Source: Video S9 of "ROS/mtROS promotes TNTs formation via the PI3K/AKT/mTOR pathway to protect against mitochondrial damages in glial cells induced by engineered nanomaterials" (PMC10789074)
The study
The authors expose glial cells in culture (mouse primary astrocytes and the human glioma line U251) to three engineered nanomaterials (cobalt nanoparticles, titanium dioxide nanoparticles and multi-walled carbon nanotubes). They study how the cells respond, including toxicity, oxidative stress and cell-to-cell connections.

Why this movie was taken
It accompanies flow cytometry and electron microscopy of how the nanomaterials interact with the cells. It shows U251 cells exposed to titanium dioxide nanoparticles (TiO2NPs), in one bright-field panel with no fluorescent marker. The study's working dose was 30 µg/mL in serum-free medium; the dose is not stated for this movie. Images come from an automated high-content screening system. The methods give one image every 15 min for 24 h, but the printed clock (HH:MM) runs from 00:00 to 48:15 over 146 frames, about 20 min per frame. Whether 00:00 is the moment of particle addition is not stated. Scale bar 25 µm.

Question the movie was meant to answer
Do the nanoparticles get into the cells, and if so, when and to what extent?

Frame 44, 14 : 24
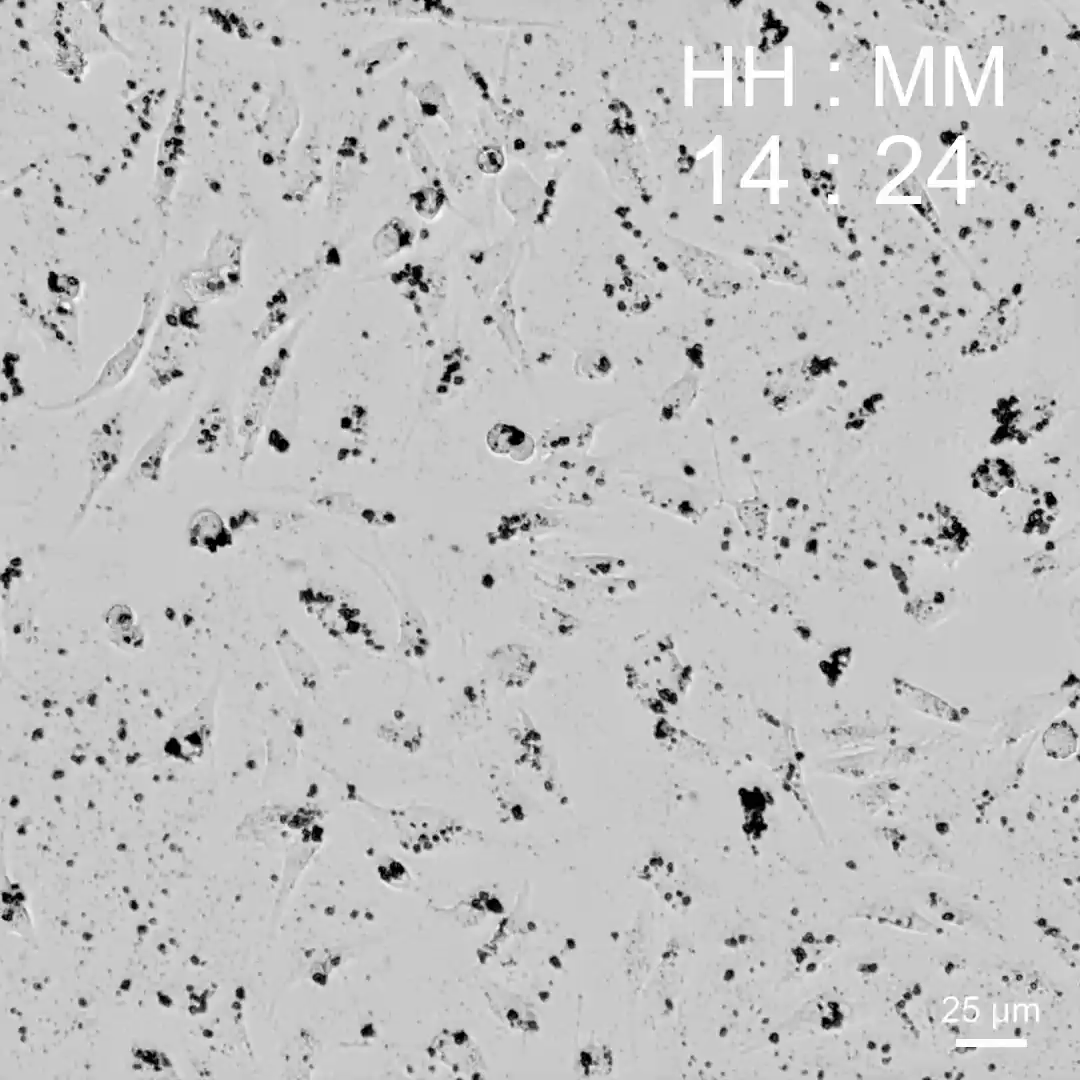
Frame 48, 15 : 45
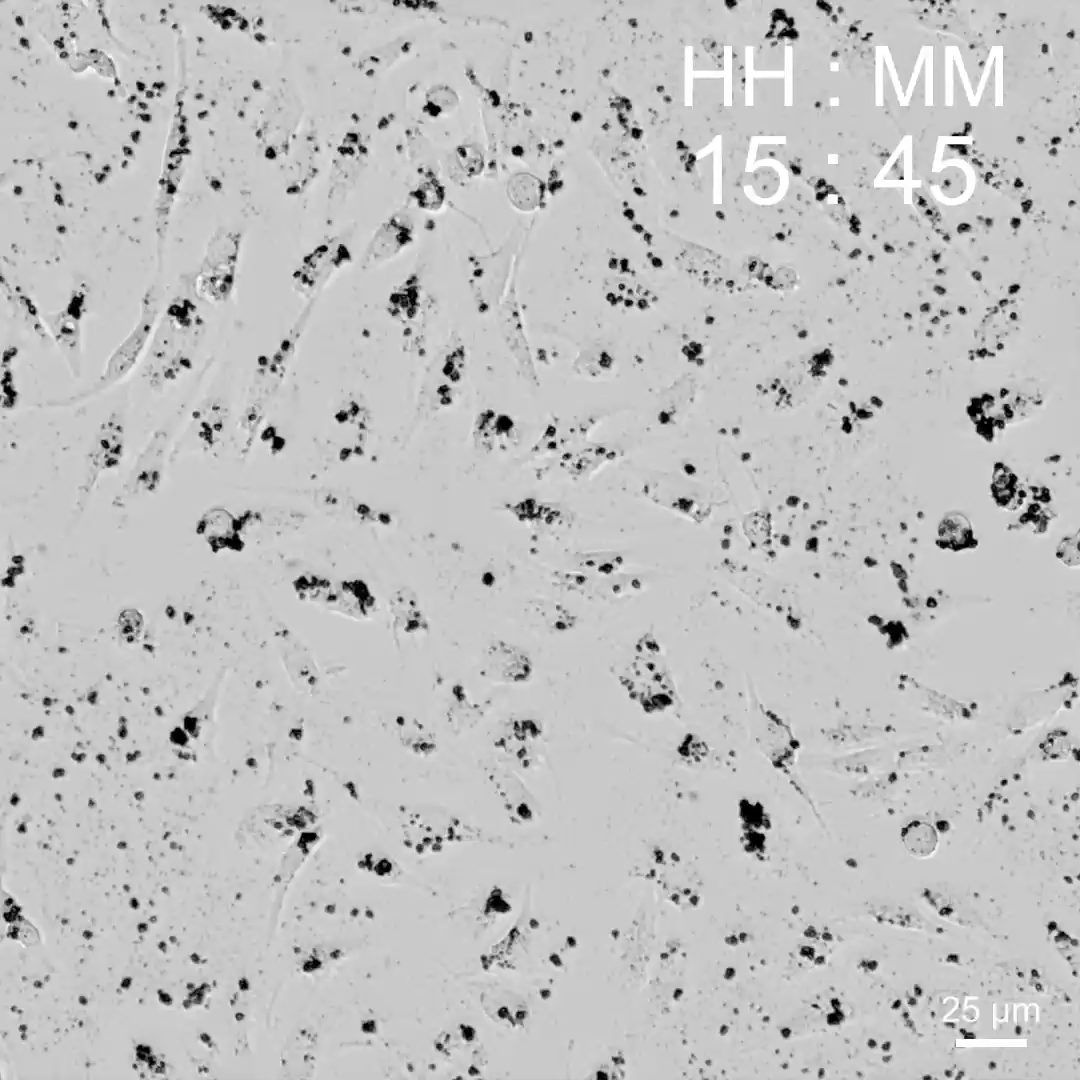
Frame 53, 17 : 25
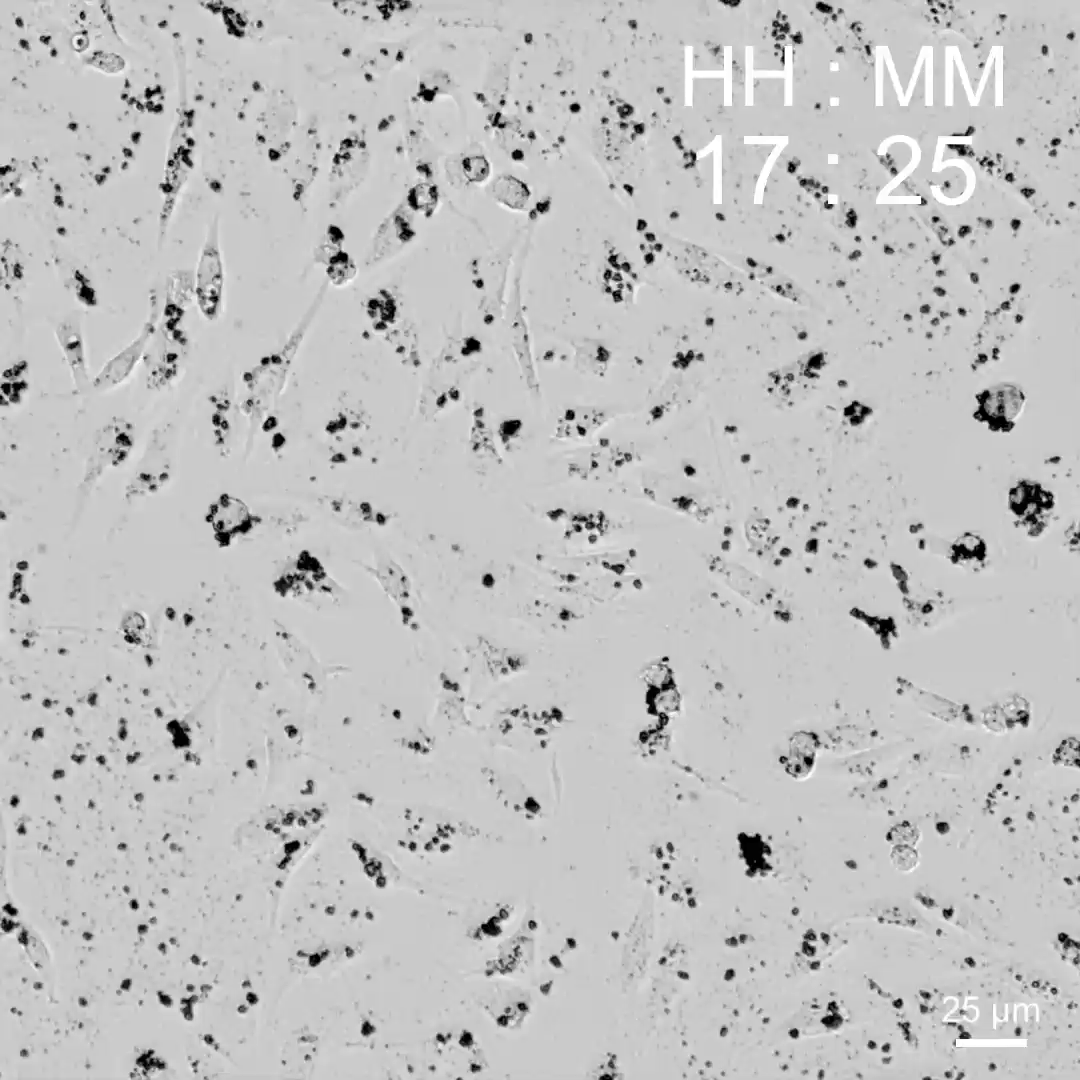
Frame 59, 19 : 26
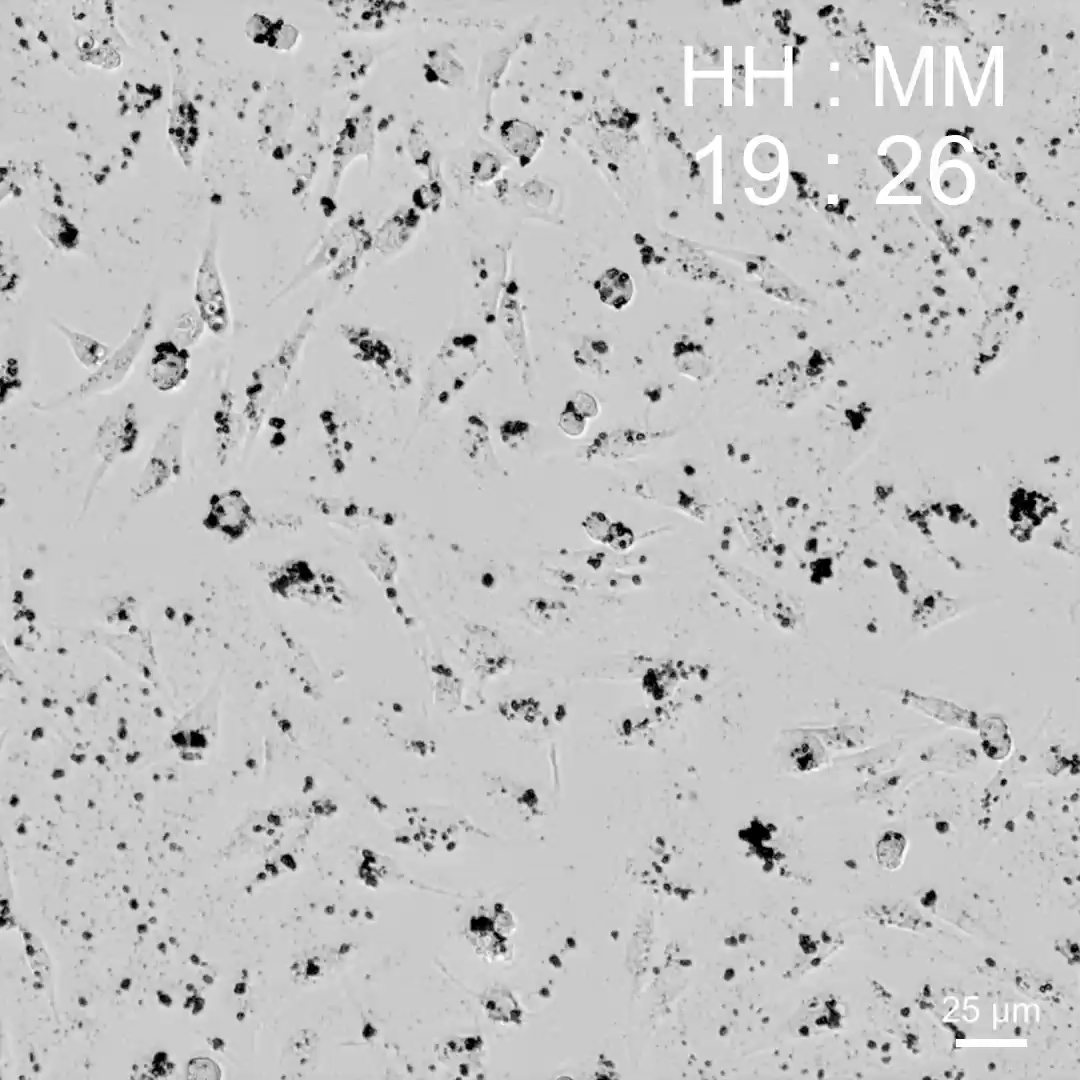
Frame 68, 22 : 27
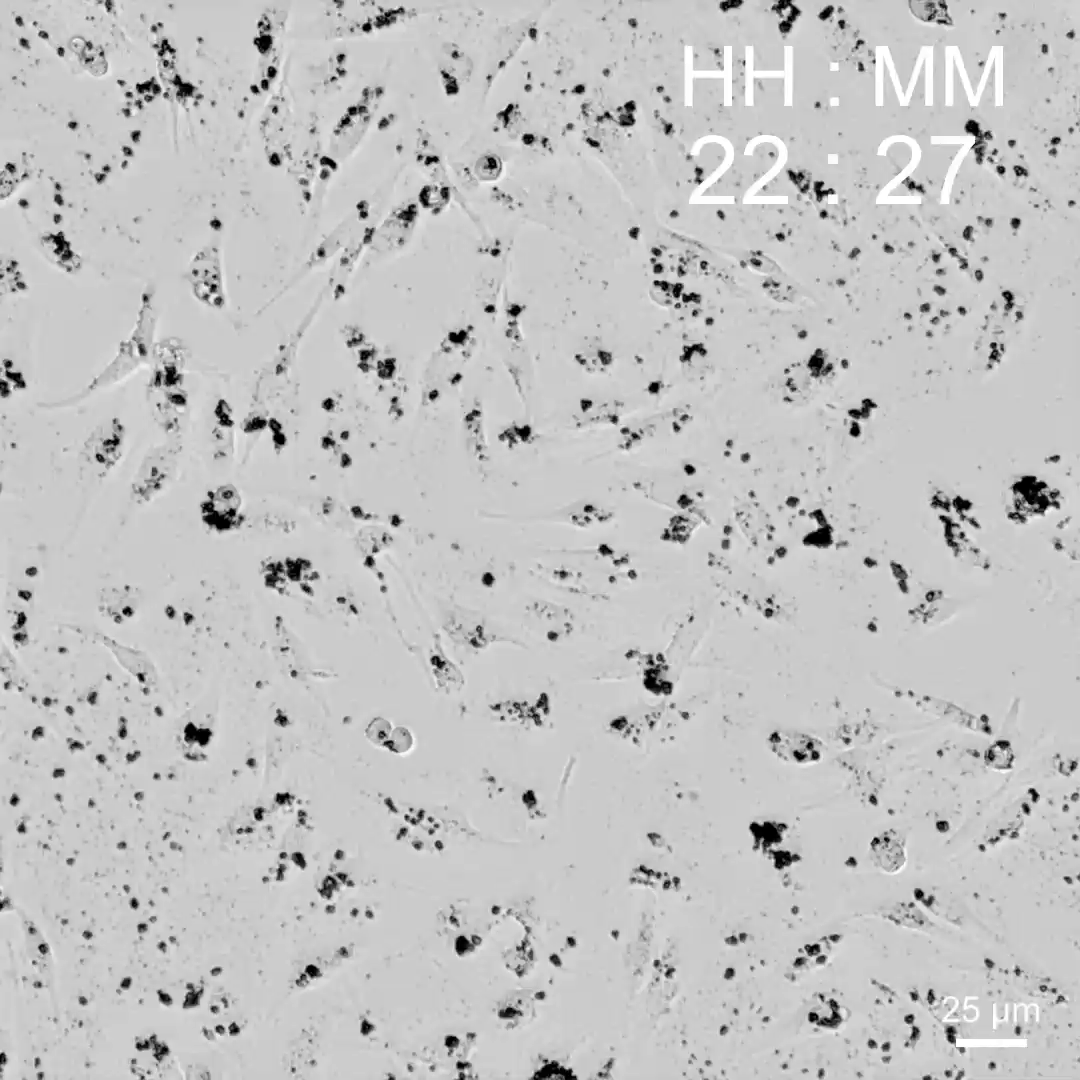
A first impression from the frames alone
Coarse TiO2 agglomerates repeatedly collect at the cleavage furrow of dividing U251 cells. Seen: in at least six cells, grains spread around a round cell end up packed between two lobes or in a band across the middle. Established: surface-bound beads ride cortical flow to the furrow in Dictyostelium (PMC6562445). Inference: much of the coarse load is attached to the outer cortex and moved by actomyosin flow, so furrow position could serve as a readout of surface versus internal material. Passive trapping of grains in the crevice between lobes is the main alternative.

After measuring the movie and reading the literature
Particle clumps gather at the dividing cell's waist
In 29 of 32 measurable divisions of brain tumour cells loaded with titanium dioxide, the dark clumps were more concentrated at the pinching waist than cell shape alone predicts, though what carries them there, and whether they are inside or outside the cell, is untested.

A dividing animal cell rounds up, then pinches at its middle. In this movie U251 glioma cells carry dark titanium dioxide clumps, and the first reader saw clumps end up in the pinch. No test here can show whether the clumps are inside or outside the cell, or what moves them: that needs a membrane label, minute-scale imaging and drugs. The annotation was also not blind. What can be tested is whether the pattern holds for divisions in general.

I scanned the whole field at every second frame, found 45 candidates, set 13 aside as unreadable, and measured 32. At the first two-lobed frame the central third of the cell holds a median 64% of grain pixels but 33% of the area. It is enriched in 29 of 32 cells (p=5e-6), and holds clearly more than half of the grains in 21. In the round cell 20-40 min earlier there is no excess (33%, p=0.45). The central share rises in all 30 paired cells. Changing threshold, band width or outline position keeps the result. Three cells fail and three are marginal. The observation is confirmed and is broader than the examples first listed.

The cause is open. Beads attached to dividing Dictyostelium move to the furrow (PMC6562445), so surface transport by cortical flow is my leading guess, at about 50%. My own measurements do not single it out. Grains in round cells lie no nearer the rim than even scatter would give, and small specks are not enriched (20 of 54, p=0.57). Passive trapping in the groove would leave the same end state. Internal cargo is a real alternative: the source's electron micrographs show titanium dioxide in the cytoplasm, and mitochondria gather at the furrow through microtubules (PMC3749163). Surface beads do not always follow cortical motion (PMC12849310). Furrow position therefore cannot yet serve as a readout of outside versus inside load.

In the source text searched, this movie is used only for uptake timing; Fig. 4 and Additional file 1 do not show division. The three other movies opened are fluorescent astrocytes and cannot test it. Searches returned no report of titanium dioxide at the furrow, but attached particles reaching the furrow are known. This is a new case of a known kind: a count, in one movie of one human cell line, for irregular agglomerates. Its use is a caution that coarse material counted as taken up might still be on the surface.

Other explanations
1. Passive trapping in the groove (about 25%). For: gives the same end state; small specks are not enriched. Against: clumps near the poles or rim in the round frame (B, E, F) lead to a higher central share, and the first two-lobed frame is already enriched in 29 of 32. Untested at 20 min sampling.
2. Internal load moved to the equator (about 20%). For: mitochondria go to the furrow by microtubules in HeLa cells (PMC3749163); source TEM shows TiO2 in the cytoplasm (Fig. 4C); radial measure does not favour the surface. Against: the same paper puts lysosomes mainly at midzone microtubules and spindle poles, so only the midzone part fits. Untested.
3. Annotation bias or clumps on the floor (about 5%). For: the annotator saw the grains, and dark grains can hide the groove. Against: 2 px jitter and threshold changes keep the result and clumps travel with the cell. A blind repeat was not done.
4. Chance: unlikely, p=5e-6.

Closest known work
Nearest opened: PMC6562445. Carboxylated polystyrene beads (0.5-6.4 um) and fixed cells attached to dividing Dictyostelium move to the furrow. Same: particles reach the furrow. Differs: organism, defined beads added to the surface, tracked motion. Left as new: the count for irregular TiO2 agglomerates in a human glioma line, 29 of 32.
PMC12849310 (opened): surface beads show no net motion with cortical waves in detached Dictyostelium; a caution.
PMC3749163 (opened): mitochondria recruited to the furrow in HeLa and other mammalian lines by microtubules; the internal rival.
PMC7671523 (opened): cites unequal inheritance of nanoparticles by daughters; the passages read do not mention the furrow.
PMC2116328 (Cao and Wang 1990) could not be opened. From memory only: 1990s tracking of surface-receptor beads in dividing mammalian cells reported movement to the equator; if right, little is new beyond the material. 
Searches for nanoparticles or TiO2 at the furrow returned no report.

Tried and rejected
Automatic detection of round cells by ring filter and template: not specific; replaced by a manual census. Set aside before measurement: M, Q, AC, AH, AI, AK, AL, AN, AO, AP, AQ, AR, AS (13). 
Radial position as proof of an outside location: rejected, it equals even scatter. Small-speck test: not enriched, biased, inconclusive. Load against central share: rho 0.25, p=0.17. 
Unequal daughter load: at the first two-lobed frame the larger side holds a median 71% (over 70% in 17 of 32), but much of that load sits on the furrow and few clumps are involved, so it is not a measure of inheritance and no claim is kept. 
One loaded cell stayed round about 8.5 h (f91-116); not pursued.

